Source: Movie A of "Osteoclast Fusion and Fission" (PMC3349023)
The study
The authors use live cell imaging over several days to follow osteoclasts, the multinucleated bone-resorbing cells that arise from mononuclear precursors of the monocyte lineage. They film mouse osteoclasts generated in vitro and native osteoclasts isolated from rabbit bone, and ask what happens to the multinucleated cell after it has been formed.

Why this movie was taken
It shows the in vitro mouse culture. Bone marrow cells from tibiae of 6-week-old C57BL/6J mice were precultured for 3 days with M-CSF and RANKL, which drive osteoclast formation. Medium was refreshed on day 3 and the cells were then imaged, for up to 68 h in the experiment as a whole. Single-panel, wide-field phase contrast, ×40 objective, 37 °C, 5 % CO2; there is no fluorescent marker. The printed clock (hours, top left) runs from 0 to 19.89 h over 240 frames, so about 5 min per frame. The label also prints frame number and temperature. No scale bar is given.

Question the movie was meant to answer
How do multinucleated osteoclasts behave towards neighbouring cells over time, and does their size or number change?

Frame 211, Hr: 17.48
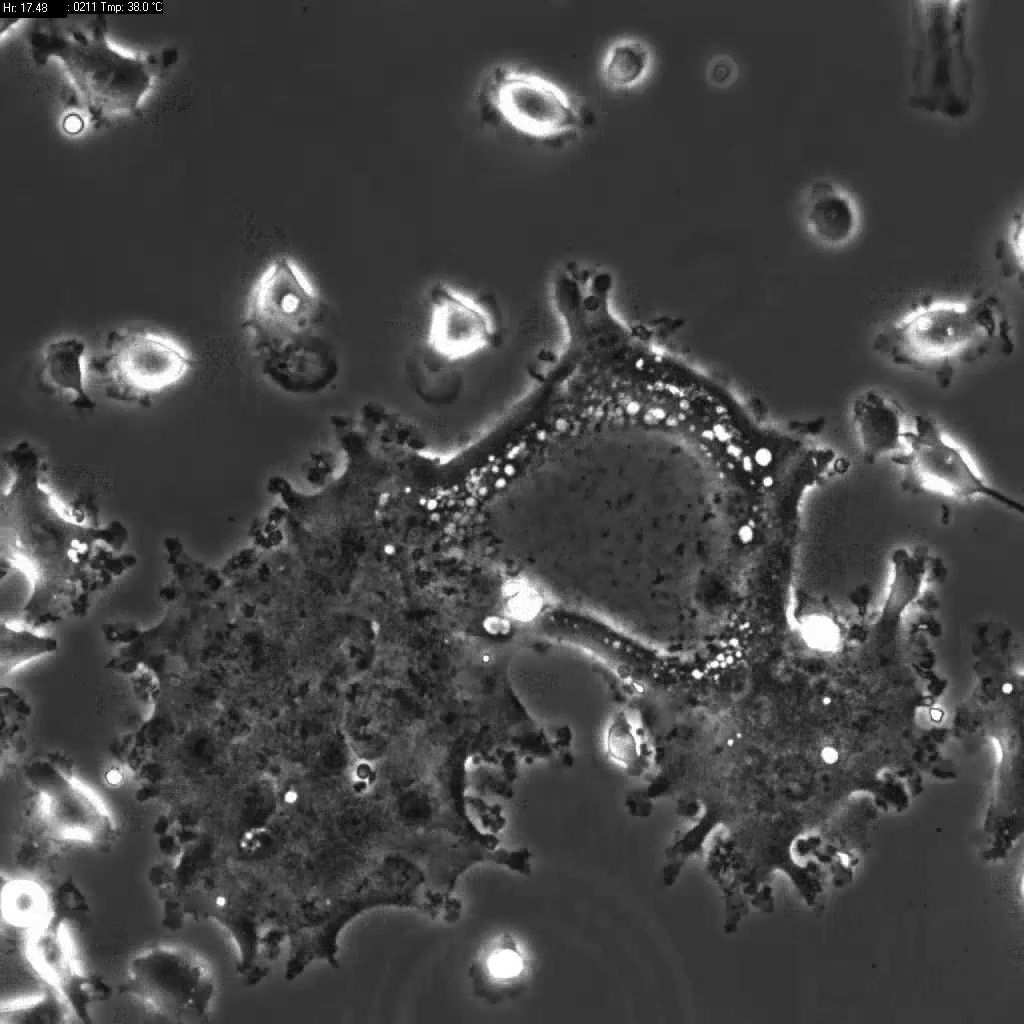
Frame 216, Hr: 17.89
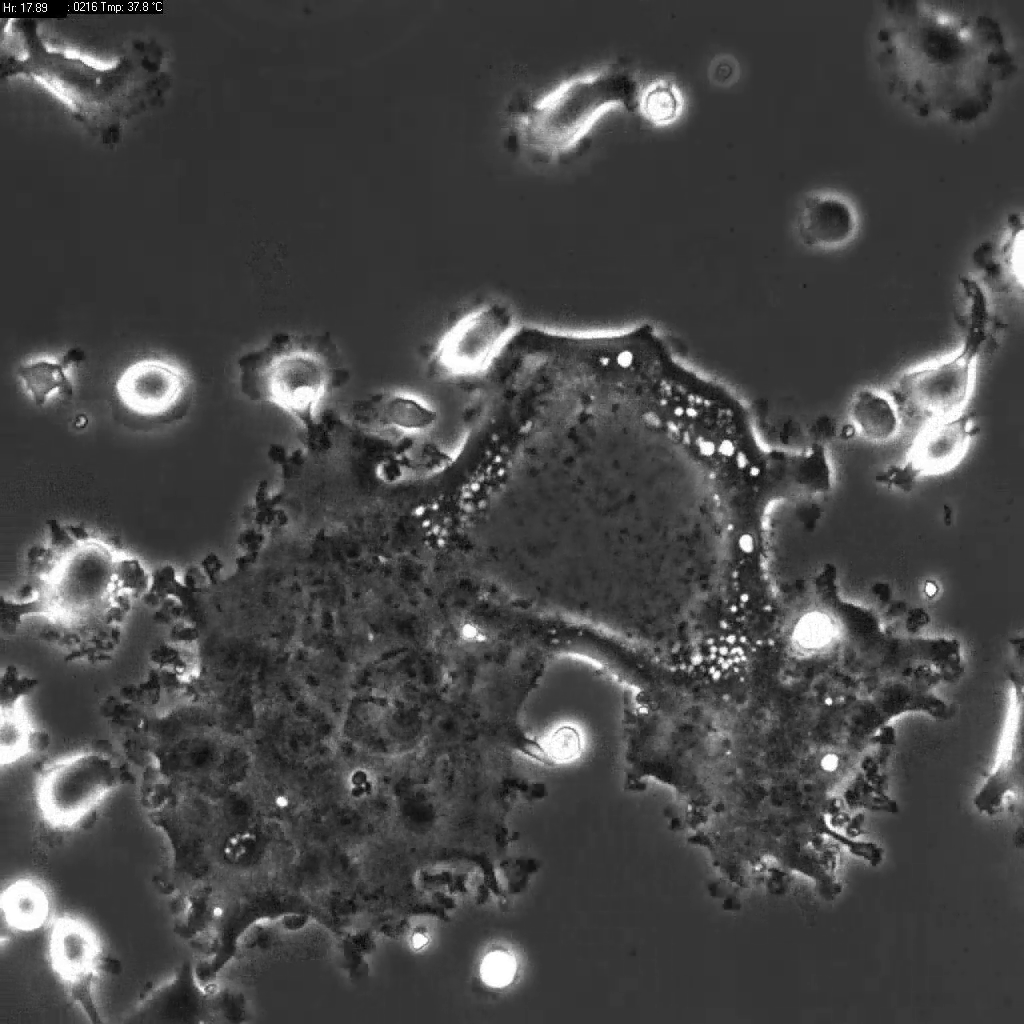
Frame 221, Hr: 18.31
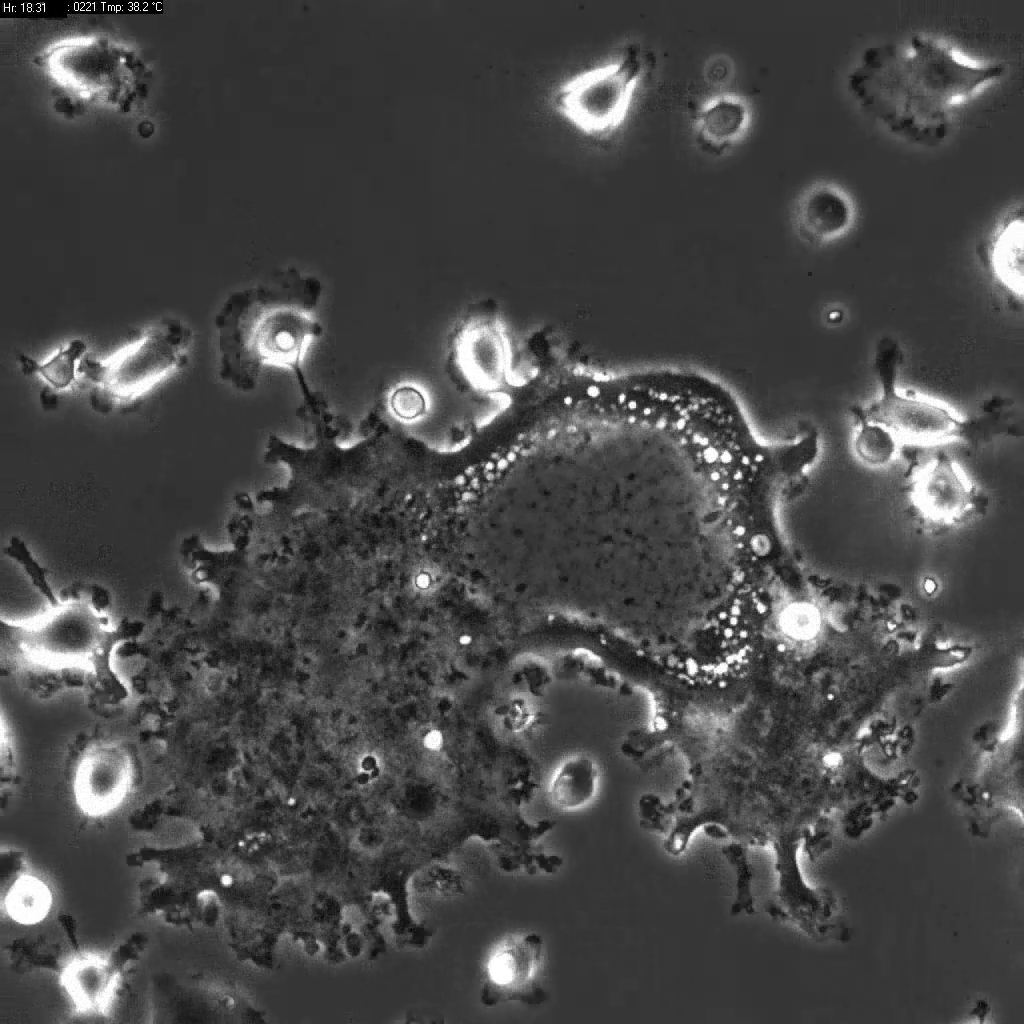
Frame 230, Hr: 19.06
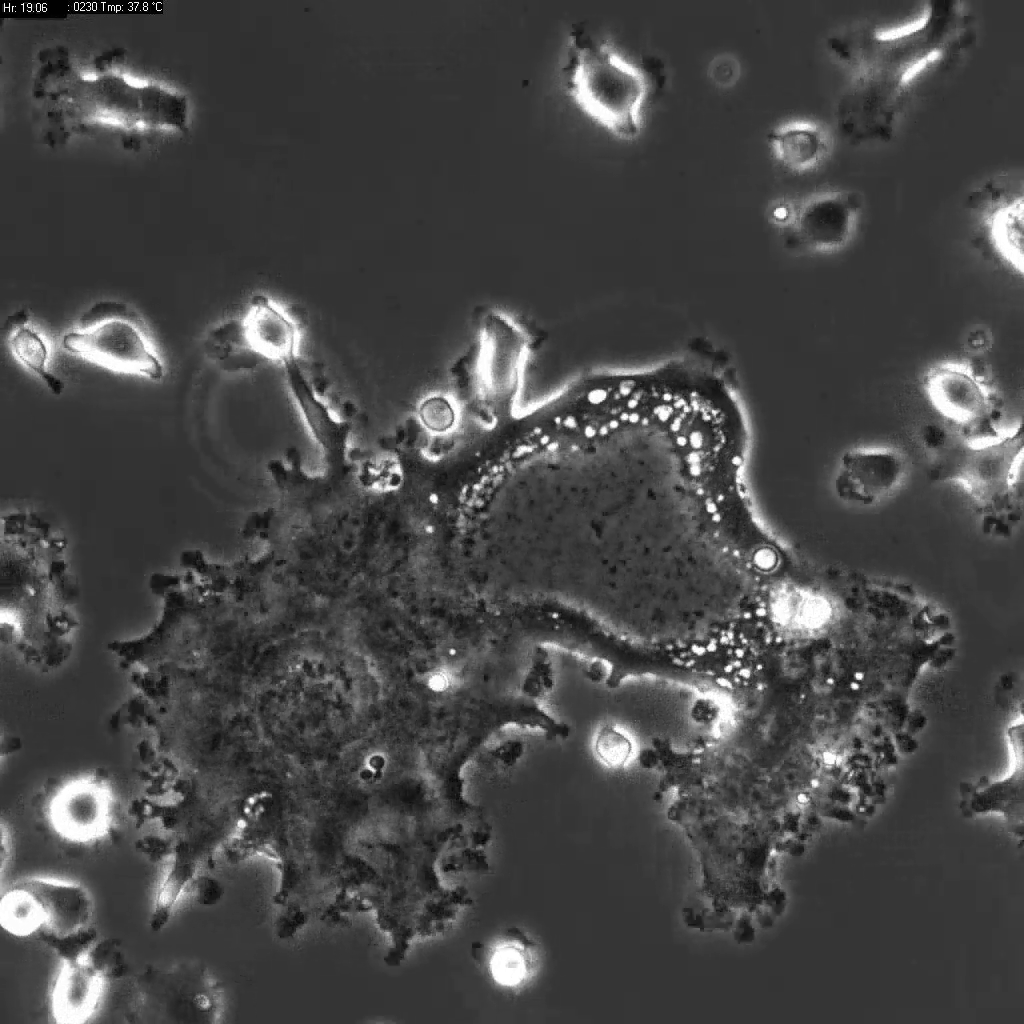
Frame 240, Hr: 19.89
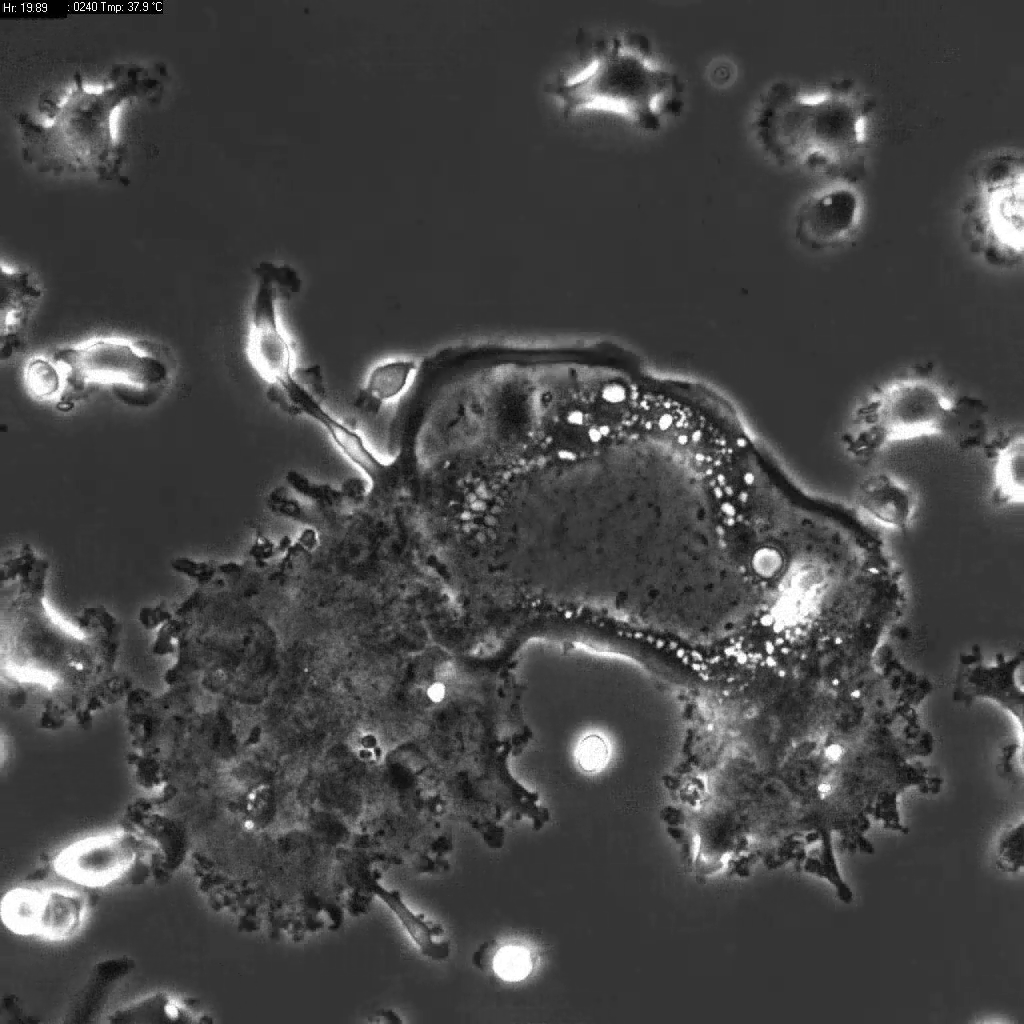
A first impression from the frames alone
A wide, nucleus-free clear domain opens abruptly and stays open, like dewetting of a thin cell film or a very large transcellular aperture. Seen: a dark-rimmed pocket opens beside the vesicle domain at about 15.9 h and merges with it by 16.3 h. The resulting clear area has a smooth outline, is close to bare substrate in phase density, contains no visible nuclei, and has displaced cytoplasm and vesicles heaped in a thick rim. It persists to the end without healing or tearing the cell apart. Known: in endothelial cells, thinning and loss of contractility can open transcellular apertures that widen like a dewetting film and are limited by a rim. Inference: the osteoclast may have dewetted its centre, leaving either an ultrathin sheet or a real hole that would make the cell a ring. My notes favoured a thin sheet, but phase contrast does not exclude a hole. Stability for over 3.5 h would be notable either way.

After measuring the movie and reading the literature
Clear window in osteoclast probably film, not hole
In one filmed giant bone-resorbing cell, a see-through window widens within about half an hour and stays open for over three hours; changing dark spots inside it suggest a thin part of the cell cleared of nuclei and vesicles rather than a hole, but no stain or height measurement was available to prove this.

What cannot be tested comes first: there is no membrane, actin or height signal here, so thickness and mechanism are inferred, from one event in one cell (1 of 3 movies).

The clear window itself is real. At frame 191 the region beside the vesicle domain is granular cytoplasm; at 192 a dark arc has appeared. The pocket inside it grows from about 1,000 to 4,600 px in four frames, then joins a clear oval already visible in the vesicle domain from about frame 178-182. The joined area reaches about 23,000 px at frame 200, peaks near 35,000 at 218, falls to about 25,000 at 226 and is about 29,000 at the end. It is therefore an enlargement and merger, fast and lasting, rather than a first rupture followed by a flat plateau.

Is it a hole? Mean brightness cannot say, because bare substrate beside the cell spans the same grey values. Texture points to a film: comparing the quietest patch inside with the quietest bare patch nearby, the domain is rougher in 8 of 8 frames. About twenty dark specks lie in each 13,400 px region, and they overlap from frame to frame only slightly more than chance, 0.089 against 0.051. That would fit short-lived podosomes or ruffles. It would also fit noise, and two measurements lean that way: quiet domain patches are almost free of very dark pixels, and the zero-speck bare control was selected for quietness. I judge a through-hole unlikely, about 5 %, not excluded.

The best reading is that ring-shaped adhesion fronts merge and push nuclei and vesicles aside. Cultured osteoclasts are known to form podosome rings that extend outward and merge into a belt or sealing-zone-like structure, and ruffled, podosome-ringed domains form on non-bone surfaces. Against it, only one of about five dark-rimmed pockets in this cell was followed by wide clearing, and the single expanding rim in Movie C did not clear. Rims alone are not enough, so causation is untested. Movie B shows a broad clear lamella within a dark belt, but peripheral and present from the start.

A fluid-filled compartment, below the cell or as a giant vacuole, remains possible. Endothelial dewetting apertures reach about 10 µm radius and reseal.

In the passages read, the source paper uses Movie A for fusion and contact behaviour and does not describe the window; Figs 1-5, 7 and 8 do not show it. What remains new is one phase-contrast time course of a probably known kind of structure. LifeAct plus membrane dye and a soluble dye would separate sheet, ventral compartment, vacuole and hole.

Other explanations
(a) Resorption-like sealed compartment on glass, perhaps with fluid beneath the cell. For: vesicles crowd round the clear area inside a dark rim; osteoclasts on vitronectin-coated non-bone surfaces form ruffled borders and clear zones inside podosome rings. Against: no ventral, secretion or height data; carbon-coated slide, not vitronectin. Overlaps with the best explanation, since its roof could be thin. About 0.20.
(b) Giant fluid vacuole or macropinosome, perhaps from a circular dorsal ruffle (ring-shaped actin waves in other cells, a check, abstracts only). For: would exclude nuclei and match the medium. Against: irregular outline that follows the cell edges and shrinks and regrows, without the bright lens-like look of the small vacuoles. About 0.15.
(c) True through-hole by dewetting. For: quick opening, smooth rim, mean density within the range of the bare notch, very low fixed-threshold speck fraction in quiet patches. Against: texture above matched bare patches in 8 of 8 frames, specks across the interior, growth by fusion of two pockets behind a dark rim. Endothelial apertures reach about 10 µm radius and then reseal. About 0.05.
(d) Optical or codec artefact. Neighbouring cells stay sharp by eye, frame differences are steady, the rim moves. About 0.02. Remainder: none of these.

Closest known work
Nearest opened: PMC1779809 (passages). Same: osteoclast podosome rings extend, merge and stabilise as a belt or sealing-zone-like structure. Differs: fixed SEM and fluorescence in its own data. Left as new: only the phase-contrast time course of one organelle-free internal window lasting over 3.5 h. PMC2941467 (opened, passages): same: podosome-ringed ruffled domains off bone; differs: vitronectin coating, fixed EM, no opening kinetics in the passages read. PMC5490010 (opened, passages): same: rim-limited widening called cellular dewetting; differs: endothelial cells with relaxed contractility, real tunnels to about 10 µm radius that reseal. Not opened, abstracts only: PMC10959525, PMC5550915, PMC5481797 and PMC4289068. My eight abstract searches (39 and within them) returned no through-hole or dewetting in osteoclasts; this is a limited search.

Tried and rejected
Phase density as a test of hole against film: it cannot decide, because bare notch light spans the same values. First turnover estimate (retained 0.23 at one frame) was inflated by a stationary structure and replaced by the masked one. First bare box in a check was unreliable (65-76 detections early) and replaced by the quietest patch, which is itself selected for quietness. In frames 199-206 the notch search ran to the edge of its strip, so those values may be open substrate rather than the notch. Texture mask undercounts area where specks are dense, so ray casting was added. A check returned no output and is not used. No µm scale: the movie has no bar and a match to Fig 3 was not measured.

